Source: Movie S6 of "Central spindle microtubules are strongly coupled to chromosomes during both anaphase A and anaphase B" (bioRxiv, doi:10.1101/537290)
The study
The authors examine microtubules of the anaphase spindle in human cells, C. elegans embryos and C. elegans oocytes. They track microtubules, chromosomes and spindle poles by live imaging, cut chosen microtubules with a femtosecond laser, and reconstruct spindles by electron tomography.

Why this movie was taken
It is a laser-cutting experiment in a wild-type C. elegans embryo during mitosis, with no RNAi. Two rectangular regions, each 8 µm long and 6 µm deep, are cut between the chromosomes and the spindle poles, one on each side of the spindle. The caption puts the ablation at t = 18 s. Green is GFP::tubulin (microtubules); magenta is mCherry::histone (chromosomes) and mCherry::γ-tubulin (poles). One panel, spinning disk confocal, single z-plane, 16 frames; the printed clock runs from 0 to 30 s, so about 2 s per frame. The image is 45 × 45 µm; no scale bar is mentioned.

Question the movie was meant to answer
How do the chromosomes, the spindle poles and the rest of the spindle behave before and after the microtubules between chromosomes and poles are cut?

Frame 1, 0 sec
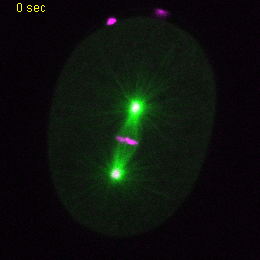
This is a one-cell C. elegans embryo in which a bipolar spindle is about to separate the duplicated chromosomes. At each pole, a centrosome rich in γ-tubulin nucleates microtubules. Some run inward to the chromosomes, which in this species are holocentric and bind microtubules along their length; others radiate as asters toward the cortex. Other work shows that cortical dynein pulls on these asters, drawing the poles apart in anaphase, while microtubules also assemble between the separating sister chromatids. Chromosomes could therefore be pulled by their connection to the poles, pushed apart from between, or both. Cutting the pole-to-chromosome microtubules on both sides tests whether segregation needs that connection.

The spindle is now in metaphase, or just before anaphase onset: histone forms a single compact plate, with no gap between sisters, midway between poles about 12 µm apart. GFP::tubulin is dense at the centrosomes and spans both half-spindles, which are still uncut, while faint astral fibres extend into the cytoplasm. The two histone-positive bodies at the embryo's edge are probably polar bodies left from meiosis, which usually mark the anterior. If so, the spindle already sits slightly toward the posterior, as expected when cortical pulling is stronger there.

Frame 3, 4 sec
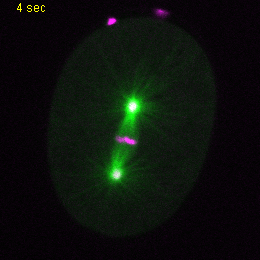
The spindle is still in metaphase, with its sister chromatids held together. Histone remains one narrow plate with no gap, and the poles are still about 12 µm apart, so neither chromosome segregation nor clear spindle elongation has begun. Both half-spindles remain continuous and uncut.

What moves is the pole nearer the polar bodies. It swings sideways by about 0.5 µm, mostly in the first 2 s, while the opposite pole and the plate stay nearly in place. The spindle therefore tilts by roughly 4°, closer to the embryo's long axis. A sideways shift without elongation suggests a brief imbalance in the forces across that aster, probably from cortical dynein pulling on astral microtubules that reach the cortex. It could be alignment or the start of transverse rocking, which in this embryo is known to build up around anaphase; 4 s is too short to tell. The plate stays centred between the poles, so the forces on the chromosomes appear balanced.

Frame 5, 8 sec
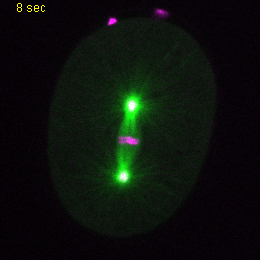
The spindle appears to be entering anaphase. The histone plate becomes straighter and visibly thicker along the spindle axis by 8 s, and the poles move from about 12.1 to 12.4 µm apart. Sister chromatids have probably begun to part, presumably as separase cleaves the cohesin holding them. No clear gap is resolved yet, so straightening or rotation of the plate could contribute to the change.

The presumed posterior pole now swings sideways by about 1.2 µm at a steady 0.3 µm/s, crossing the embryo's long axis, while the other pole shifts only slightly outward. The spindle was aligned with that axis at 4 s and now turns about 6–7° away from it, so this is not an alignment movement. Stronger sideways motion at the posterior pole fits the larger cortical dynein pull known there, and makes the start of anaphase rocking more plausible, although the swing has not reversed. The plate follows and stays midway between the poles, as expected while both intact half-spindles link the chromosomes to the centrosomes.

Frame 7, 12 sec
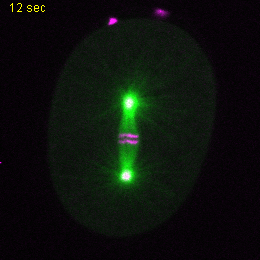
The embryo is now in anaphase: sister chromatids have let go along the full width of the plate. Histone forms two parallel bands by 12 s, about 1.0–1.1 µm apart, compared with roughly 0.6 µm at 8 s, where the thickening was indeed the start of separation. Parting together as flat sheets fits near-simultaneous cohesin loss and holocentric attachment along each chromosome.

The poles gain only about 0.2 µm (to 12.6 µm), less than the sisters do. Chromosome-to-pole distances may therefore have shortened slightly, but by about 0.1 µm per side, close to measurement error. Both half-spindles are still intact, so pulling toward the poles and pushing between sisters remain equally possible; this is the baseline for the cut.

The presumed posterior pole's swing stalls after 10 s, while the other pole moves about 0.5 µm the opposite way. The spindle now lies about 11° off the embryo's long axis, having turned further from it, which is hard to explain as alignment. Opposite sideways movements of the two asters fit early rocking, with cortical dynein the probable force, though a stall alone does not show that the swing will reverse.

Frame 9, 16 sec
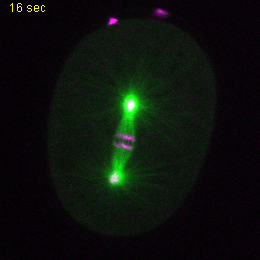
Anaphase continues with both half-spindles intact, and no cut is visible yet. The sisters move apart as two parallel sheets, from about 1.0–1.1 to 1.6 µm, while the poles go from 12.6 to about 12.9 µm. Spindle elongation therefore matches only about half of the sister separation. The rest would be a shortening of 0.1–0.15 µm in each pole-to-chromosome distance, close to measurement error. Tubulin between the sisters is dimmer than in the half-spindles but not absent, so neither pulling nor pushing is excluded.

The presumed posterior pole reverses its swing. It moves about 1.9 µm back across the embryo's long axis, accelerating to roughly 0.6 µm/s, and the spindle turns about 10° to lie almost along that axis again. This to-and-fro motion is what rocking looks like, and the larger posterior movement fits stronger pulling there, probably by cortical dynein; the other pole shifts only about 0.3 µm the opposite way. Both poles and the chromosomes also slip posteriorward by roughly 0.3–0.6 µm in the last 2 s. The chromosomes rotate with the spindle but lag slightly, bowing it, as expected from a force applied at the pole and transmitted through a flexible half-spindle.

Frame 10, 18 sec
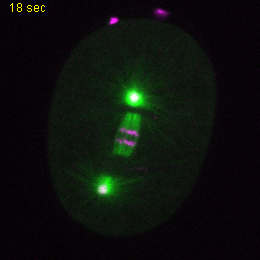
The laser has now severed both half-spindles, and the poles spring apart. Tubulin is lost between each centrosome and the chromosomes, and pole separation jumps from about 13.0 to 16.8 µm, nearly 2 µm/s against 0.1–0.2 µm/s before. Bleaching alone would not release the poles, so intact spindle microtubules were restraining outward pulling, probably by cortical dynein on the surviving asters. The presumed posterior pole recoils about 2.8 µm and the other 1.4 µm, supporting stronger posterior pulling.

The sisters neither spring apart nor collapse together: their gap grows from about 1.6 to 1.8 µm, close to the earlier pace. They remain in one central unit with tubulin between them and severed stubs outside, whose newly exposed ends are probably mostly minus ends, more stable than plus ends in other work. This favours a central link or push, but two seconds is too short to settle it. The unit shifts about 0.8 µm, mainly anteriorward, possibly because the anterior connection was cut last.

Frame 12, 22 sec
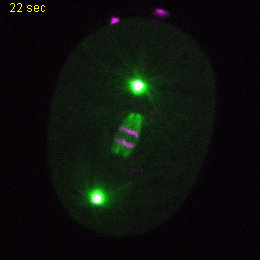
The chromosomes keep separating without visible spindle fibres joining them to either pole. From 18 to 22 s the histone sheets go from about 1.9 to 2.2 µm apart, roughly 0.08 µm/s, slower than the 0.13 µm/s or so just before the cut but not stalled. Meanwhile the poles part from 16.8 to about 20.7 µm, roughly 1 µm/s, half the initial recoil rate. The central unit's midpoint barely moves as the poles leave, so the two are largely uncoupled. An outward push from sliding or growing microtubules between the sisters is now the likeliest driver, although faint remaining links cannot be excluded.

The two sides of the cut behave differently. The remnant still attached to the posterior centrosome shrinks within these 4 s, whereas the chromosome-side stubs keep nearly the same length, about 3.3 µm anteriorly and 2.2 µm posteriorly. That fits spindle polarity: earlier laser cuts in this embryo made the new plus ends depolymerise toward the centrosome (PMC5437269), while the ends exposed on the chromosome side should be mostly minus ends. The unit tilts about 6° relative to the pole axis, perhaps turned by cytoplasmic flow.

Both poles now travel about 2 µm, so the unequal first recoil may reflect the order of cutting as well as stronger posterior pulling.

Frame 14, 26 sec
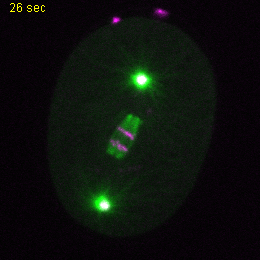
The sisters keep parting while their poles move independently, which strengthens the case for an outward push from the microtubules between them. Their gap grows from about 2.2 to 2.5 µm, near the previous pace, with dim tubulin still between the sheets and no fibres visibly spanning to either pole. The whole unit, stubs included, stays about 7.7–7.8 µm long and any stub loss is within error, so the severed ends remain largely stable.

The poles separate more slowly, from 20.7 to 22.7 µm apart (about 0.6, then 0.3–0.4 µm/s), probably as the recoil dissipates. The posterior aster also reverses its sideways motion: having been carried away from the embryo's long axis since the cut, it now moves back toward it by about 1.5 µm, mostly in the last 2 s. Its sideways forces are therefore not settling, and the asters still seem to be pulled from the cortex, probably by dynein. The anterior pole drifts slightly the same way. The central unit moves about 0.9 µm, sideways against the asters and posteriorward, and turns roughly 10°, opposite to the pole axis. That is hard to explain by a stiff remaining link, and cytoplasm displaced by the moving asters could be carrying the unit.

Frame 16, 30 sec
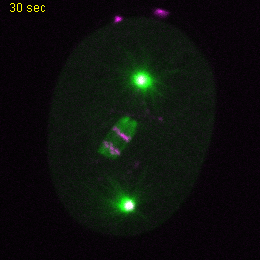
The sisters keep separating 12 s after the cut, still without visible fibres linking them to either pole. Their gap widens from about 2.5 to 2.9 µm, no slower than before, with tubulin persisting between the sheets. This supports microtubules between the chromosomes as a sufficient outward driver, though one focal plane cannot exclude sparse links. The anterior stub keeps its length of about 3.3 µm, while the posterior one shortens from about 2.1 to 1.7 µm, so any loss is mainly posterior. The posterior sister sheet has also become uneven beside its straight anterior partner, perhaps because its chromosomes are pushed unequally or tilt out of focus, and this may account for part of the apparent shortening.

The posterior aster continues its return swing, sweeping sideways about 4.2 µm across the embryo's long axis and accelerating from roughly 0.75 to 1.4 µm/s, while the anterior pole ends almost where it began. Pole separation falls to about 21.8 µm because the arc of the swing also brings the posterior aster nearly 1 µm back toward the middle. Asymmetric cortical dynein pulling, as in rocking, is the likely cause.

The chromosomes move about 1.1 µm the opposite way. Their unit turns a few degrees one way while the pole axis turns about 11° the other, further evidence of mechanical uncoupling and consistent with cytoplasmic return flow.

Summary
The first mitotic spindle links two centrosomes through microtubules to holocentric chromosomes, while its asters reach toward the cortex. At 0–4 s the embryo is in metaphase, with poles 12 µm apart. Sister chromatids begin parting by about 8 s and form two sheets by 12 s. At 16 s the sheets are 1.6 µm apart and the poles about 12.9 µm, with half-spindles still intact. The posterior pole is already rocking: it swings off the embryo's long axis until about 10 s, then back.

At 18 s the cut frees both centrosomes, which recoil at nearly 2 µm/s, reaching 20.7 µm apart by 22 s and 22.7 µm by 26 s. Cortical dynein probably supplies this pull, as known from other work. The chromosomes, severed stubs and microtubules between the sisters stay together as one unit, and the sisters continue apart to about 2.9 µm at 30 s. The posterior aster reverses sideways after 22 s and sweeps across the long axis by 30 s.

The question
Before the cut, chromosomes and poles move as one spindle (0–16 s). Afterwards the poles fly outward, while the sisters neither follow them nor collapse, but separate along their own axis (18–30 s). The movie clearly shows that visible continuity with the poles is dispensable for continued separation, and that the intact spindle restrains the poles.

Sister separation averages roughly 0.13 µm/s before the cut and 0.09 µm/s after. That slowing need not mean a lost pull: in the study's uncut wild-type embryo the sisters part at about 0.06–0.08 µm/s over the same range of gaps, so the cut embryo is no slower. Conversely, in the study's movie of a gpr-1/2(RNAi) embryo cut between the chromosomes, separation stalls for about 20 s. In 16-cell embryos, too, cutting between a pole and the chromosomes left chromatid motion largely unchanged (PMC13448692). Together these favour an outward push from the microtubules between the sisters, but sliding and growth are not distinguished here. A small contribution from the poles cannot be excluded in one embryo and one focal plane followed for 12 s.

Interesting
1. The chromosome unit turns against the pole axis, ending roughly 30° off it, and moves opposite to the posterior aster's late swing (22–30 s). The uncoupling is fairly certain; cytoplasmic return flow as the cause is a guess. Tracking yolk granules or injected beads after cutting would test it.

2. The cut ends behave asymmetrically. The remnant on the posterior centrosome shrinks within 2–4 s, whereas the chromosome-side stubs last 12 s; the anterior one stays about 3.3 µm and the posterior one loses about 0.5 µm, mostly late. New plus ends are known to depolymerise toward the centrosome in this spindle (PMC5437269), so the lasting ends are probably mostly minus ends, perhaps stabilised or crosslinked. I am moderately sure of the persistence, unsure of its cause. Photobleached marks on the stubs, and cuts after depleting minus-end binders such as PTRN-1 or the depolymerase KLP-7, would test this.

3. The posterior aster's sideways motion reaches 1.4 µm/s after the cut, against 0.6 µm/s before and at most about 0.4 µm/s in the uncut embryo, even during its full rocking. The intact spindle may therefore damp rocking, though embryos vary and the aster had also been pulled nearer the posterior cortex. My confidence is moderate. More timed uncut controls, and cuts after GPR-1/2 depletion, would separate these.

